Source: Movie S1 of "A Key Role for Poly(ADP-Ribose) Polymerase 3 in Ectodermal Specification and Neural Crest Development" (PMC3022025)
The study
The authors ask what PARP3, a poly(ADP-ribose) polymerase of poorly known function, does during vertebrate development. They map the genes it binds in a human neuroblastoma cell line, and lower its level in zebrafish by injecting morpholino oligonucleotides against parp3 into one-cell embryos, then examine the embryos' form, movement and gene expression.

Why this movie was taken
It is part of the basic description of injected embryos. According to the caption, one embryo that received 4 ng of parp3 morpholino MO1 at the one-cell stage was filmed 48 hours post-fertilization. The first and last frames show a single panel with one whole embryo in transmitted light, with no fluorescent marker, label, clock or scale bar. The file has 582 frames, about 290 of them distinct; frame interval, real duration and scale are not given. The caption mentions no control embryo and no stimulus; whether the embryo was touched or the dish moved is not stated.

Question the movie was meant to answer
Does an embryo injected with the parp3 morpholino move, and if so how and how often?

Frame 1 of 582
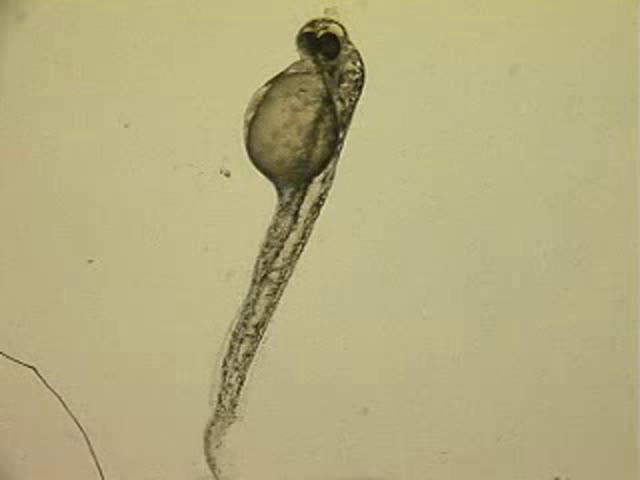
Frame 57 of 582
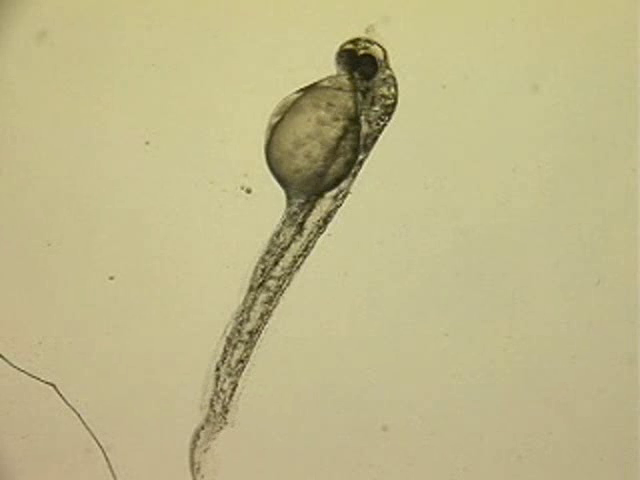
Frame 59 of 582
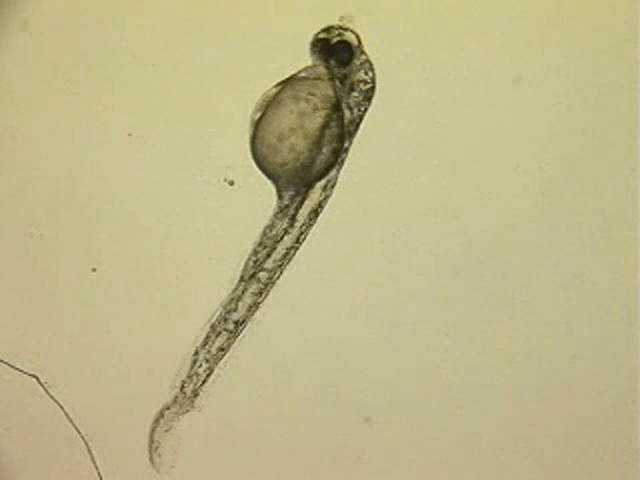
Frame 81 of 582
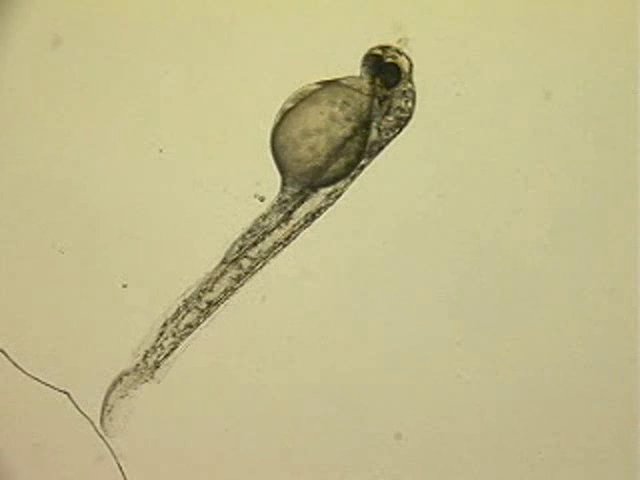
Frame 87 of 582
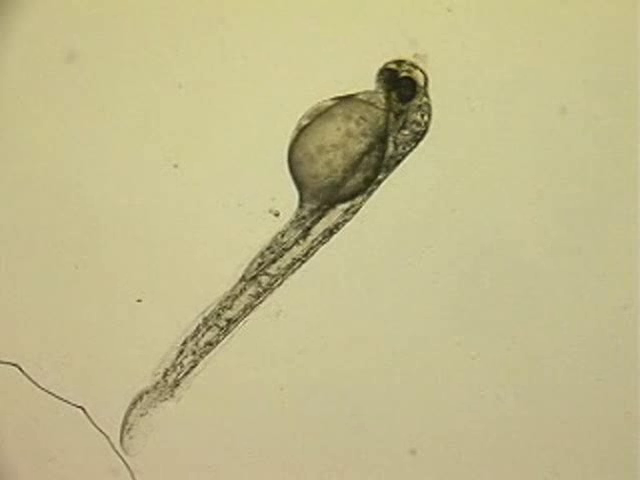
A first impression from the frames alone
Two-way strokes always turn the embryo the same way, about 80 degrees in total. Seen: each bout turns the axis with the tail going toward the yolk side, by about 5 to 27 degrees, although the trunk bends both ways within each bout. Between bouts the turn stops or reverses slightly. Established: symmetric left-right beating of a straight fish should give thrust, not a turn of constant sign. Inference: three causes compete. Motor drive or muscle strength may be unequal on the two sides, the hooked tail may act as a fixed rudder, or lying on one side may rectify the strokes. The rudder idea would mean that a shape defect alone can look like a motor defect.

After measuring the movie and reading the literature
Side-lying embryo always pivots tail toward its belly
One zebrafish embryo lying on its side turned the same way, tail toward the belly, in five of five bursts of tail beating, about 78 degrees in all; its shape and posture could explain this without a left-right fault in nerves or muscles, but the cause is untested.

One zebrafish embryo, injected with parp3 morpholino and lying on its side, alternates between rest and bursts of tail beating. I checked whether every burst turns it the same way. What would settle the cause, a control sibling or a straight tail for comparison, is not in the file.

The turn is real: five of five bursts swing the tail toward the yolk. Specks and scratch in the dish never rotated by more than about half a degree, while the trunk axis turned about 78 degrees. Four bursts gave 17.5, 18.2, 17.9 and 27.1 degrees, and the yolk-to-eye line agrees within two degrees. The opening burst, re-measured, gave about 7. Within bursts the trunk bends both ways. Five equal signs in one animal are weak statistics.

The turn is active in at least one burst: in frames 393-434 the dish moved one pixel and the embryo turned 18 degrees. Between bursts 3 and 4 the axis crept back 6 to 7 degrees. I suspected dish movement, but rest windows with and without it drift alike, so this creep is unexplained.

The interpretation needs narrowing. Symmetric left-right beats should not turn an upright fish seen from above. This fish is seen nearly in profile, so the turn on screen is largely a nose-up/nose-down rotation in its own frame, which left-right symmetry does not forbid. Unequal left and right drive is not required, but not excluded: the body is somewhat oblique and one bend sign is slightly commoner.

Among shape and posture causes, the tail hook gives the right sign. The tip bends away from the yolk in four of four averaged rest images; water thrown along it should push the tail toward the yolk. Simple drag on the yolk would push the other way. The pivot lies near the yolk, which advances at most 30 pixels per burst. No force was measured, beats are aliased, and stroke and recoil sizes showed no consistent asymmetry.

The paper uses the film only for 'little movement'. Figure 1 shows missing inner ears and curled bodies, unlike this straighter fish; figures S1 and S2 show no movement. The nearest report is of ear-defective morphants that lean and circle. Curved, side-floating, circling larvae and the caution that body defects spoil swim tests are also in print.

For this single embryo, the best reading is an ordinary consequence of shape and posture, seen as a movement and inferred as a cause. 'Reduced motility' here includes repeated beating that gains little ground.

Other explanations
1. Unequal left-right motor drive or muscle strength: for, constant sign in 5 of 5 bouts, an oblique body, and a slight excess of one bend sign (51-60% negative); against, bends take both signs and in-plane turning needs no left-right asymmetry. Motor-axon staining called normal at 24 hpf does not test symmetry. About 0.2. 
2. Yolk or flank contact without a role for the hook: for, pivot near the yolk; against, simple ventral drag with thrust along the more dorsal trunk would swing the tail dorsally, opposite to what is seen (inference). About 0.2, counted within shape plus posture. 
3. Dish rotation: excluded. Water drag from dish moves: excluded for bout 393-434 (1 px of movement), weak at rest; the other bouts did overlap with dish moves. Below 0.03 as main cause. 
4. Vestibular loss (paper: morphants lack inner ears, a group statement; not checked in this embryo): may explain side-lying, less directly the sign. About 0.1 as direct cause. Untreated 48 hpf embryos also commonly lie on their side (general knowledge). 
5. Chance run of signs: about 0.1.

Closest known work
Nearest: PMC3149068 (opened): beta-tectorin morphants with ear defects at 5 dpf lean on one side, stay on the bottom and swim in circular or corkscrew paths. Same: ear-defective, side-leaning, turning fish. Different: age, poked, explained by balance; the passages read give no turn sign per bout and no tail hook. 
PMC4213728 (opened): manganese-treated larvae float on their sides, have curved spines and swim in circles, attributed to long motor bursts. 
PMC4539348 (opened): says larvae with body and tail abnormalities would obviously swim abnormally and so tests shape-normal morphants; the first reader's caution is thus in print. 
PMC7054361 (opened): individual 6 dpf larvae keep one turn direction from a brain bias, after lights-off. 
Left as new: only the measured constant sign relative to yolk and tail hook in one side-lying 48 hpf embryo (10 searches).

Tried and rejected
Dish rotation and dish-driven water drag as main cause. My own first idea that the slow reversal between bouts is driven by dish moves: tested and not supported; its cause is unknown. Foreshortening as a test for out-of-plane strokes: uninformative, length varied with mask noise. Stroke versus recoil size: no consistent larger head step in one direction (clockwise/counter 7.8/3.6, 4.4/6.0, 4.8/4.5, 6.6/4.5 deg), and aliased. Yolk-drag couple: predicts the opposite sign. First segmentation run gave no output; the next mis-segmented frames 1-4, and the early trunk trace was wrong at frames 5-17 until re-measured. Automatic midline at the extreme tip was distorted by scratch and faint fin, and in one of four windows (frames 87-104) does not show the dorsal bend, so the hook rests on the averaged images.

